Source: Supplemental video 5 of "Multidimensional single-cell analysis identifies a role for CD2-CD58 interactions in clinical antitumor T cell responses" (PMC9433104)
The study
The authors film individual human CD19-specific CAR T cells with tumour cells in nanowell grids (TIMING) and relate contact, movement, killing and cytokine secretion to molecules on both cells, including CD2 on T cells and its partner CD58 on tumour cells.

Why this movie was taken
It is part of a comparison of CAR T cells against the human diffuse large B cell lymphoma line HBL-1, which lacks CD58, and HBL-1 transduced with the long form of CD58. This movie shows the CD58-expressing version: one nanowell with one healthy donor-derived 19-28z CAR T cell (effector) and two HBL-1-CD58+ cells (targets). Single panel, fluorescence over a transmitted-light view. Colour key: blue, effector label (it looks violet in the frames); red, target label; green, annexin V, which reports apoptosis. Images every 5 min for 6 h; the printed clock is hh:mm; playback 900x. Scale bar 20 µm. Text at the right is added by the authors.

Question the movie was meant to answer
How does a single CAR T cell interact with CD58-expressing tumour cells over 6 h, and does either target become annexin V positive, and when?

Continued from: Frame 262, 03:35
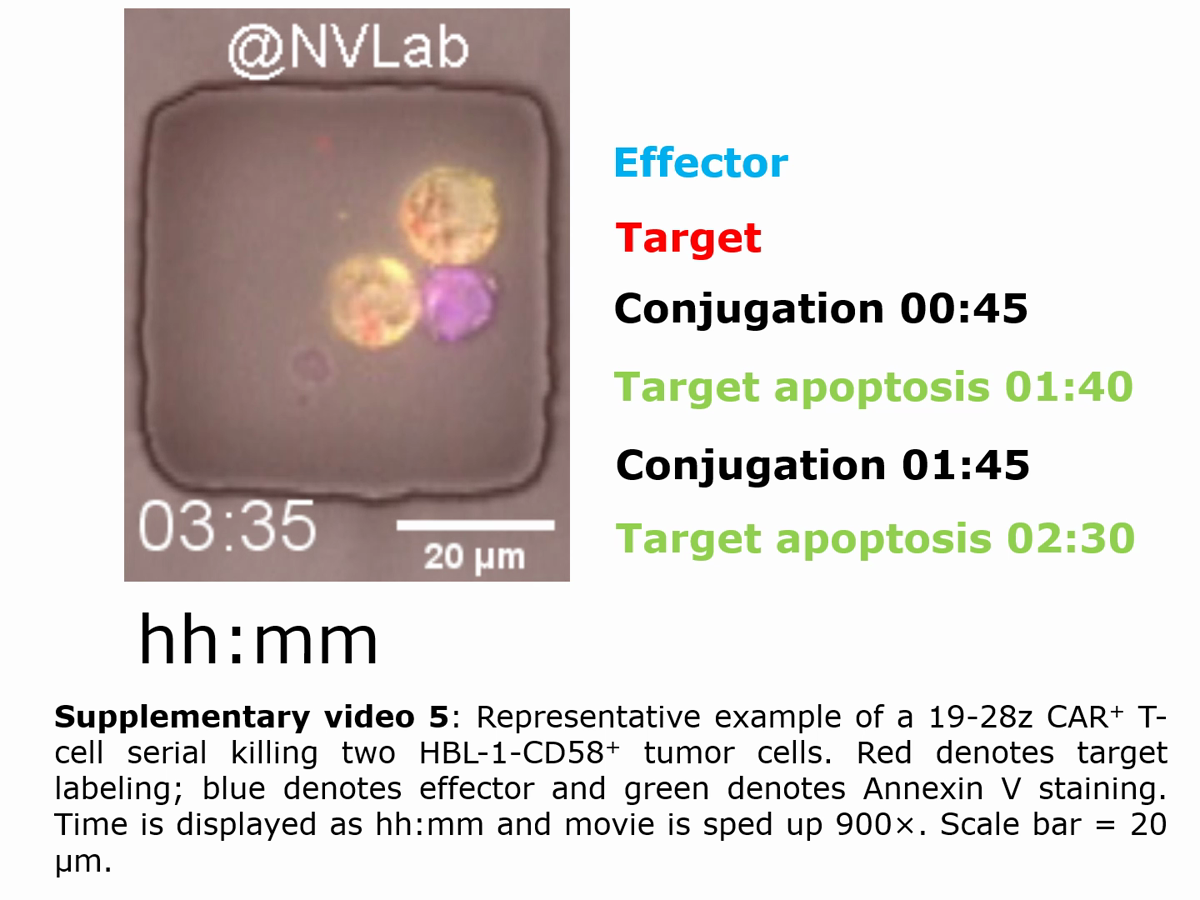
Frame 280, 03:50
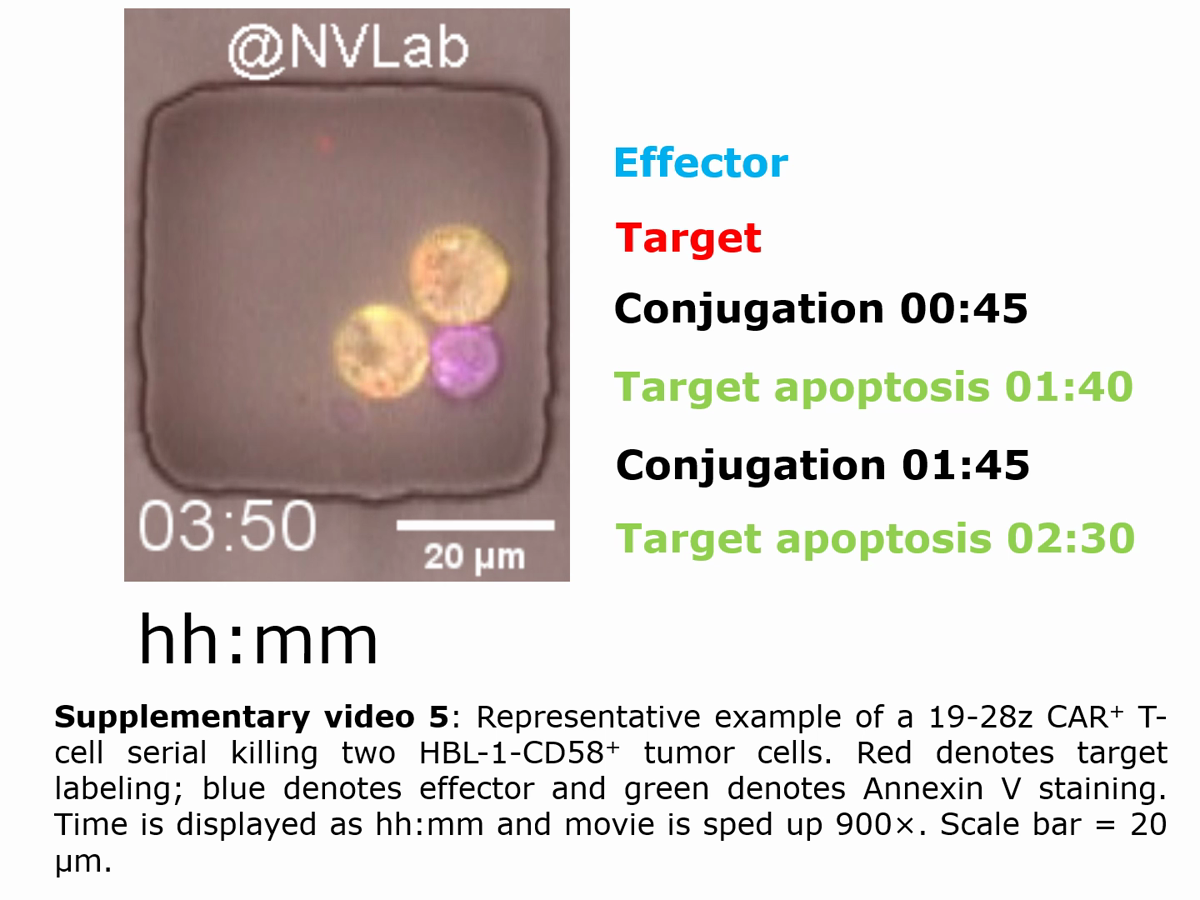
The CAR T cell is still actively motile more than an hour after the second kill, yet it does not leave its dead targets. It stays compact against both tumour cells through 03:40. By 03:45 it has stretched to about 13 µm, sending a broad, thin lobe beneath the first target toward the well wall while its denser body stays beside the second. By 03:50 it has rounded up again. This cycle suggests actin-driven probing followed by actomyosin contraction, with residual adhesion probably holding it back.

The first target moves about 5 µm toward the wall and then back as the T cell extends and shortens, which fits traction. The final shift is less certain evidence, because loose material drifts the same way.

Both targets remain annexin V positive, round and unfragmented. The first target's knob turns toward the wall and flattens to a blunt corner, indicating rotation and weakening my suggestion that it could not be retracted. The T cell remains annexin V negative.

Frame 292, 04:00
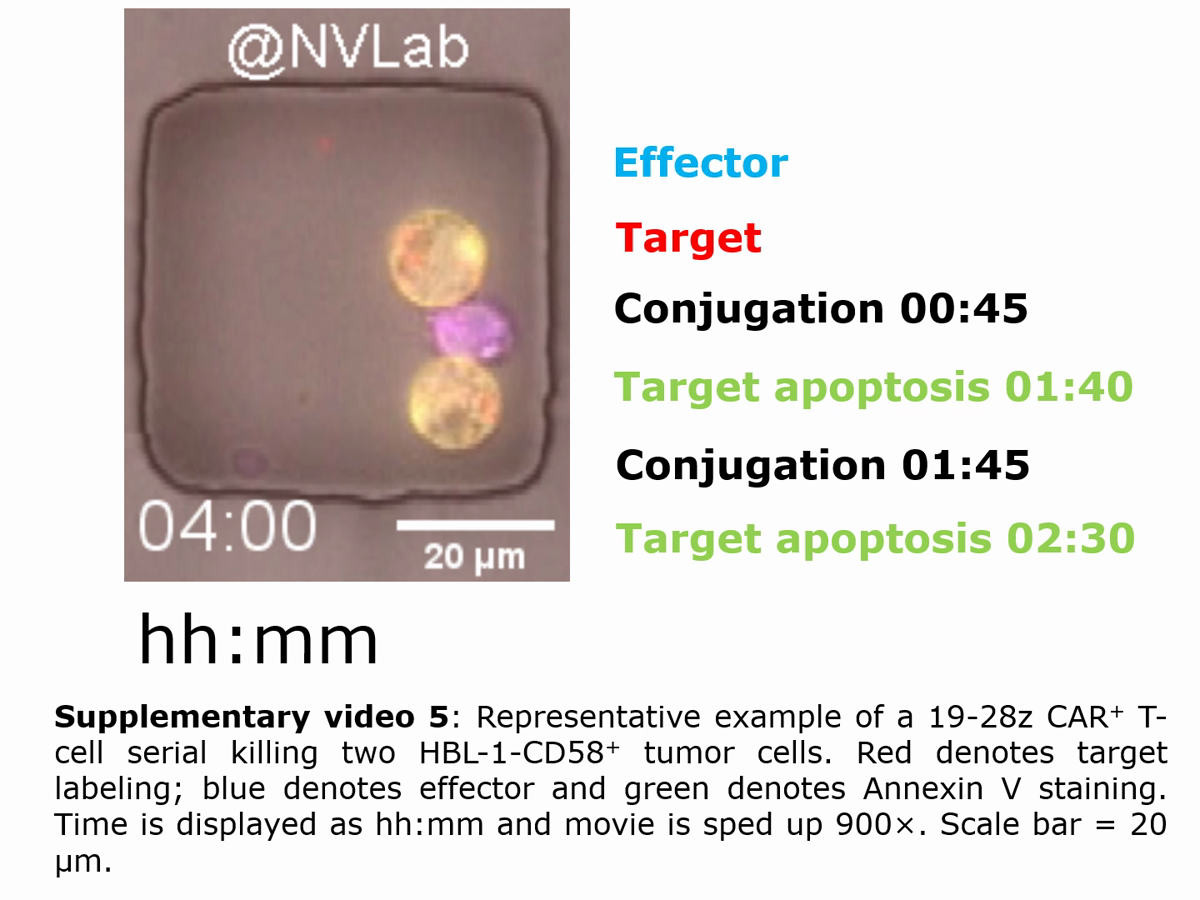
The CAR T cell remains a moving bridge between its two dead targets, but now it parts them. At 03:50 the tumour cells touched; by 03:55 the T cell lies in the widening gap between them, and by 04:00 it links them in a row. The second target swings about 12 µm around it in the last 5 minutes, while the first hardly moves. Loose material drifts the opposite way along the well, so T-cell traction through a persisting adhesion is a better explanation than flow for this swing. The smaller shift before 03:55 could be drift.

Fine projections appear on the T cell's wall-facing side after it moves from the wall, then on the opposite side as it returns. This trailing position suggests retraction fibres, although filopodia are possible.

Annexin V persists on both targets. The first has lost its blunt corner and shows uneven internal labelling, perhaps from apoptotic reorganisation or rotation, without visible fragmentation. The T cell stays annexin V negative.

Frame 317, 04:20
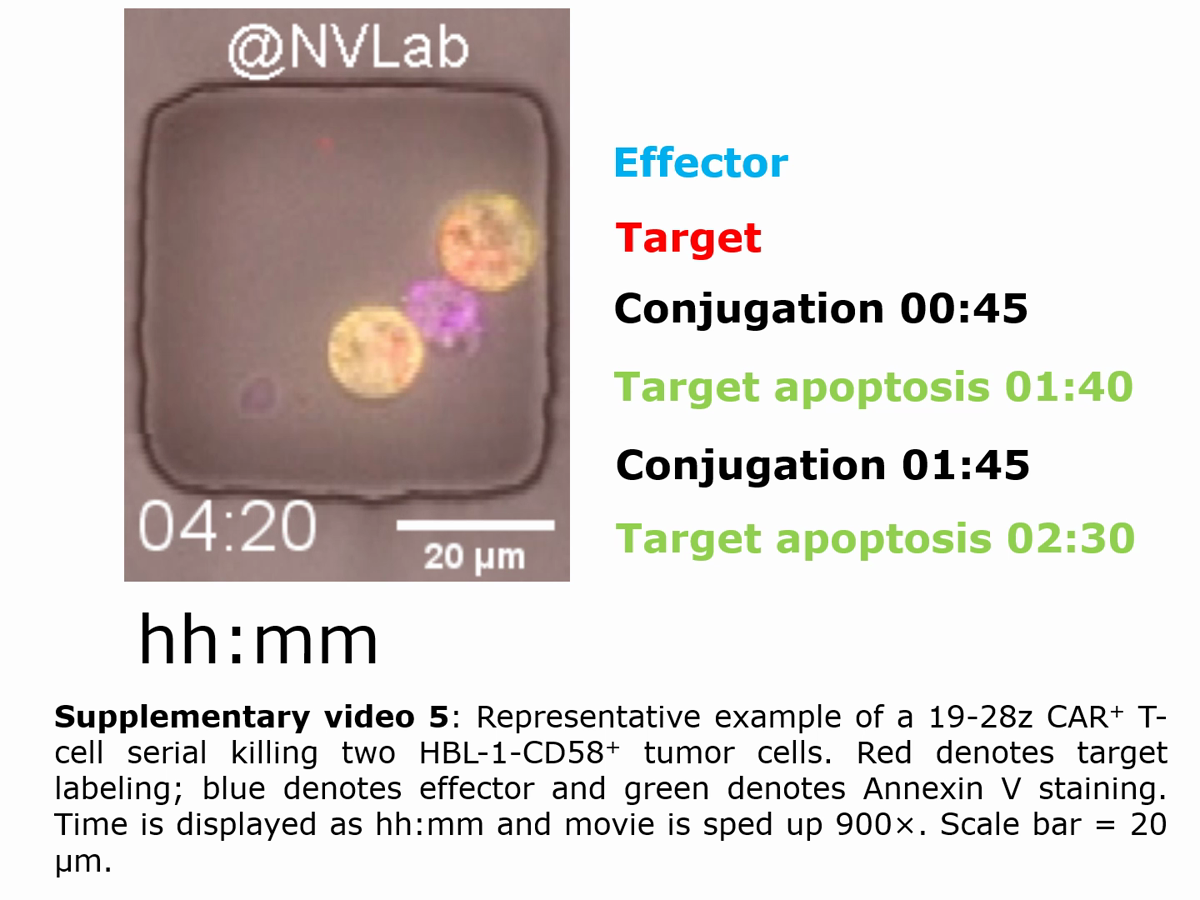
The CAR T cell stays coupled to both dead targets as a flexible bridge, but its own surface becomes much more irregular. From 04:00 to 04:10 the row of three shifts only modestly. By 04:15 the first target has moved about 8 µm to the wall, with the T cell following. In the last 5 minutes the second target swings about 12 µm away from the wall while the first moves much less. Loose material drifts the other way, so T-cell traction through persisting adhesion again explains this better than flow.

The T cell changes from a smooth oval to an angular body with a wall-side tail at 04:15, then to a knobby, ragged one. The tail fits a retraction fibre, but projections elsewhere around the cell mean that cannot be the whole explanation. Ruffling is likely; early stress blebbing is possible, although the T cell remains annexin V negative.

Both targets remain round and annexin V positive; their shifting internal patterns suggest rolling rather than fragmentation.

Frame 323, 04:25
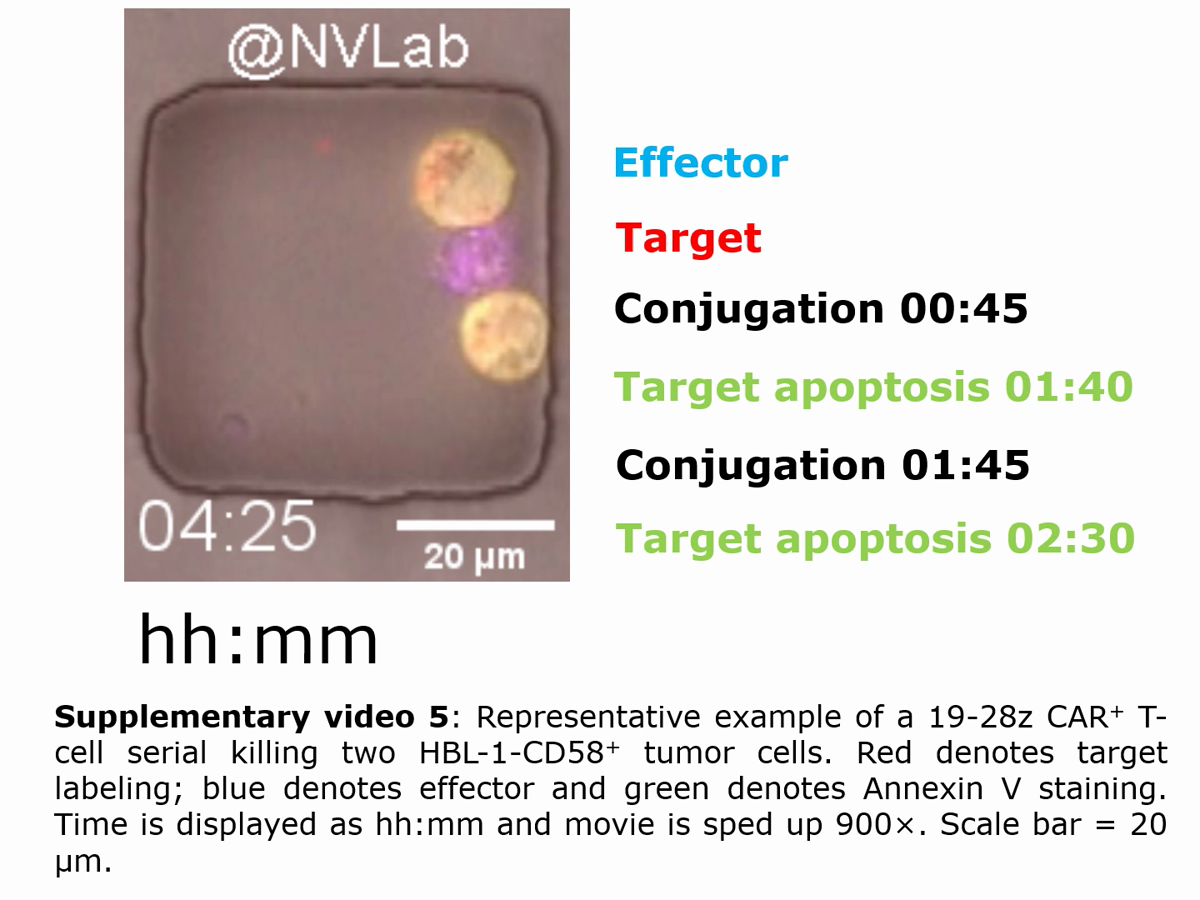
The CAR T cell still holds both dead targets, and the three cells now move almost as one linked body. The row turns by about 60° and comes to lie along the well wall: the second target swings back about 16 µm, while the T cell and first target each shift about 8 µm. The targets' centres stay roughly 20 µm apart with the T cell between them, which suggests persistent adhesion at both contacts, perhaps through residual CD19 or CD58. T-cell crawling or contraction probably drives the turn. Loose material moves the opposite way, arguing against uniform flow, though a local eddy remains possible.

The T cell is rounder and its coarse projections have shrunk, favouring reversible ruffling over progressive stress blebbing, although its edge is still uneven. It remains annexin V negative.

A small point reappears on the first target's wall side and its uneven labelling has shifted, fitting rotation. Both targets remain annexin V positive and unfragmented.

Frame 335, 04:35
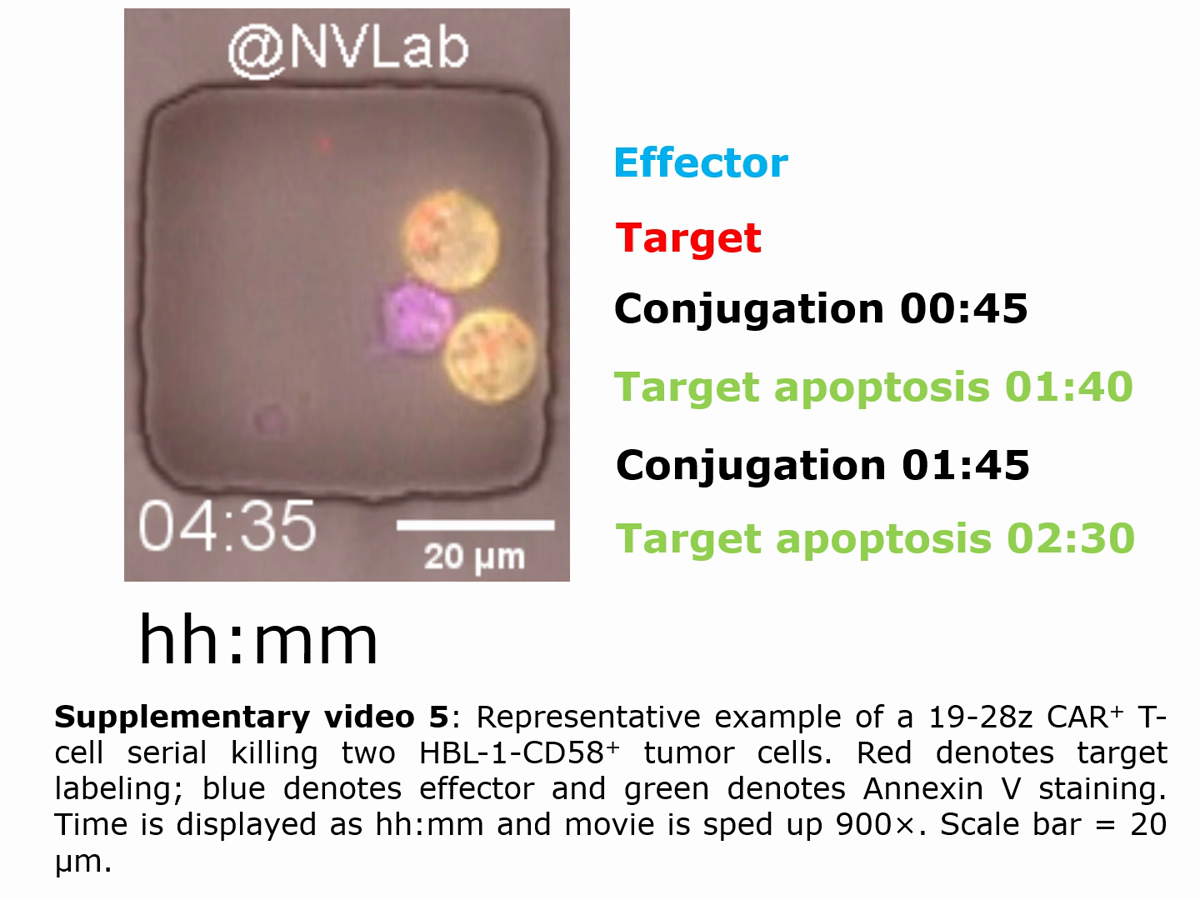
The CAR T cell now folds its row of three, drawing its two dead targets closer together. Until 04:30 it still sits in line between them, moving with them about 3–5 µm off the wall. By 04:35 it has moved about 9 µm out of line toward the well interior, and the first target follows by about 8 µm, while the second shifts only about 3 µm. The targets' centres close from about 21 to 15 µm, so the linkage is a hinge at two adhesive contacts, probably bent by T-cell crawling or contraction. Loose material moves opposite to the T cell and first target, again weakening a flow explanation.

At 04:30 a narrow, beaded link joins the T cell to the second target. It could be a stretched membrane tether, or a small fragment caught at the contact; by 04:35 they are directly apposed.

The T cell's surface smooths, then becomes angular with a fine outward filament, supporting reversible cortical remodelling. It remains annexin V negative; both targets stay positive and unfragmented.

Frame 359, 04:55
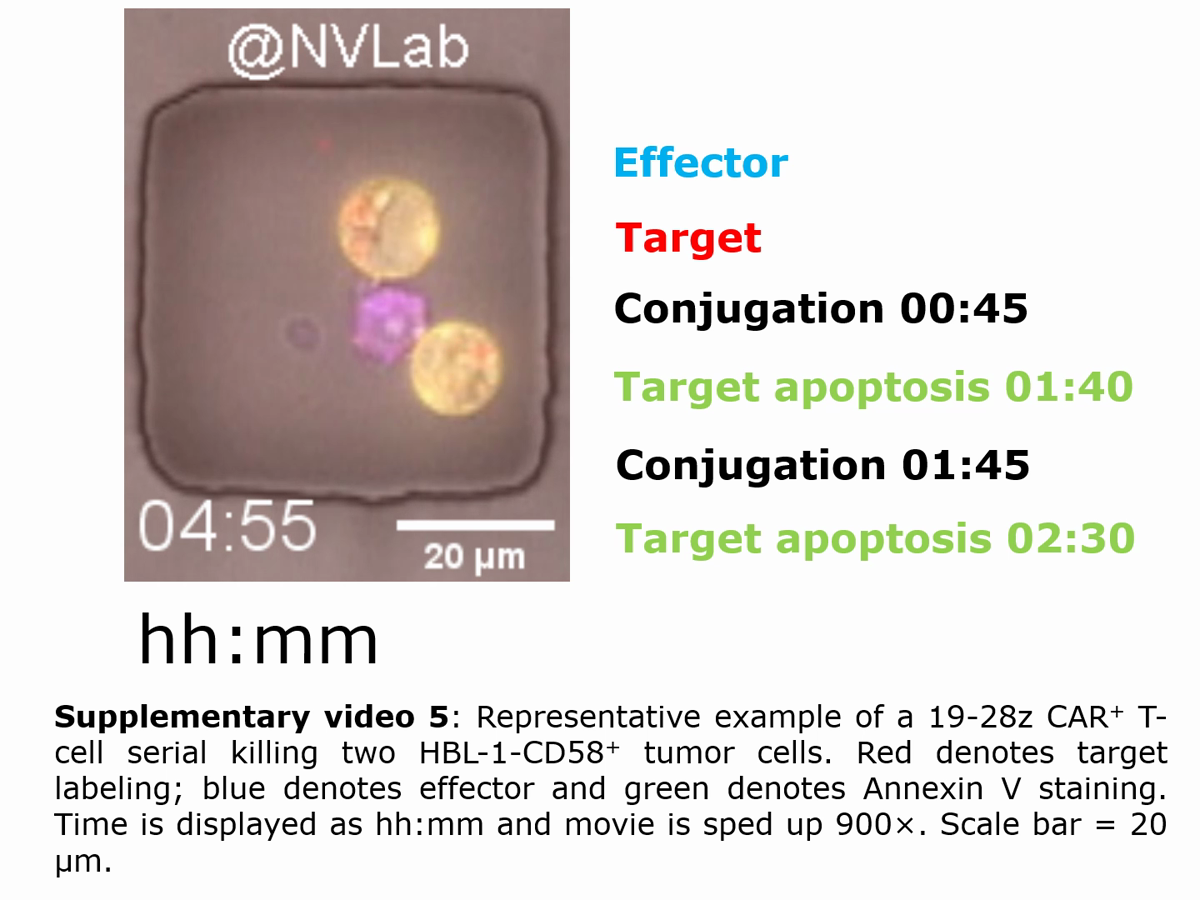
The CAR T cell works as an active, deformable hinge between its two dead targets, opening and closing the trio by changing its own shape. By 04:45 it has stretched to about 16 µm through the gap, with a broad, thin lobe reaching toward the well wall. By 04:50 it has withdrawn to the interior side, and the targets' centres have closed from about 20 to 12 µm, so they touch. By 04:55 it has compacted between them and they are again about 20 µm apart. Loose material hardly moves during that last separation, so T-cell wedging or traction is likelier than flow. Actin protrusion followed by actomyosin contraction probably drives the cycle, with residual adhesion preventing departure.

The first target's label gathers in one half beside a smooth pale region at 04:40 and 04:55, but looks more uniform between. A pale region has come and gone in this cell since about 03:00, so it is probably a lasting internal asymmetry, perhaps a swollen compartment or the nucleus beside clumped cytoplasm, turning in and out of view. Both targets remain annexin V positive and unfragmented; the T cell, now angular, remains negative.

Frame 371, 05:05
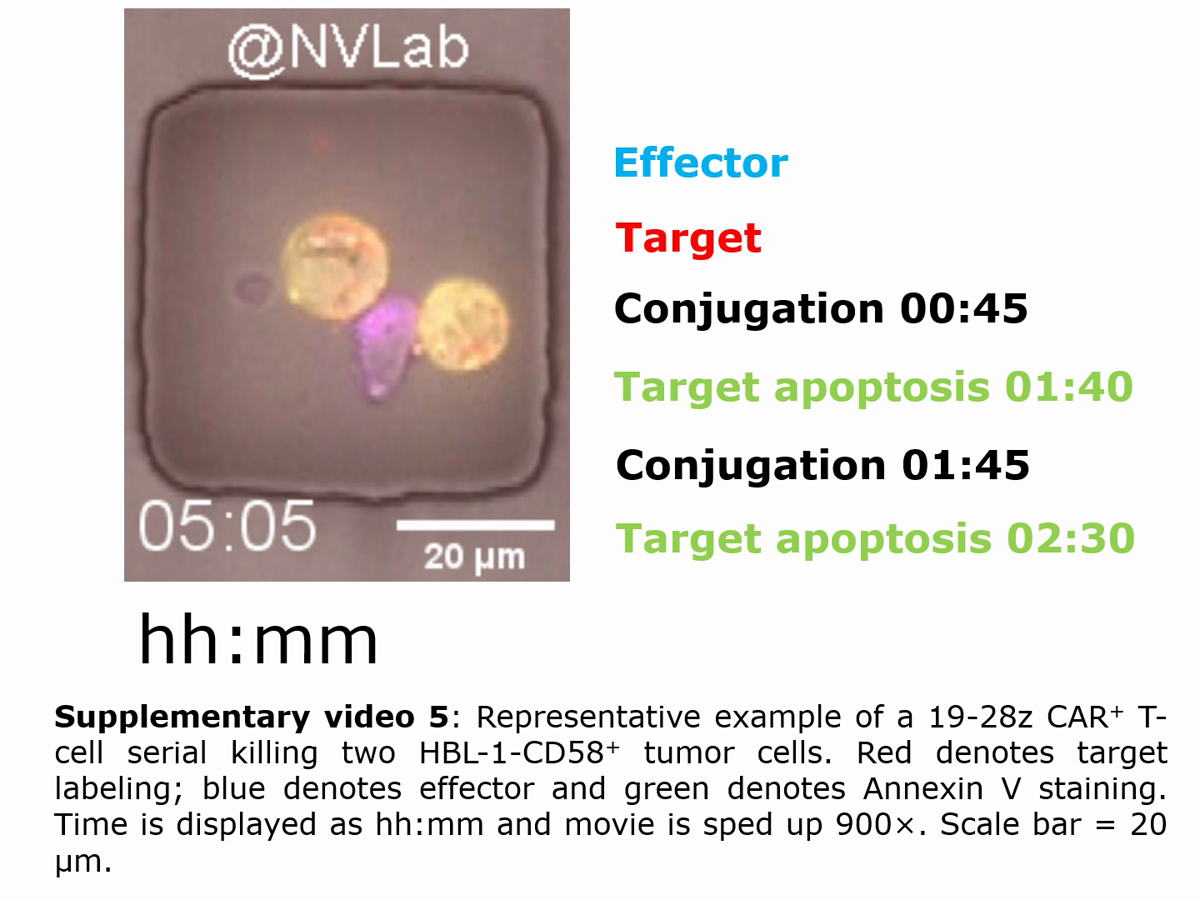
The CAR T cell repolarises while still attached to both dead targets, turning from a compact angular body into a teardrop. By 05:00 it is a blunt wedge. By 05:05 it is about 14 µm long, with its broad end in the cleft between the targets and a narrow end pointing away. This resembles a leading edge toward the targets and a trailing uropod. It could equally be pulling out of the cleft with its broad end still stuck.

The pair turns about 40° while the targets' centres stay roughly 18–20 µm apart. Until 05:00, loose material shares part of the drift, so flow may contribute. In the last 5 minutes that material stays still while the second target moves about 6 µm and the first about 3 µm the opposite way, better explained by T-cell traction. A tiny labelled bead at the second contact could be a tether remnant or shed fragment.

The first target is starting to enlarge: steady near 13 µm across since about 02:50, it reaches about 14 µm by 05:05, while the second stays near 12 µm. This may be early osmotic swelling as its membrane fails. Its pale region vanishes at 05:00 and returns in a new position, supporting rotation. Both targets remain annexin V positive and unfragmented; the T cell remains negative.

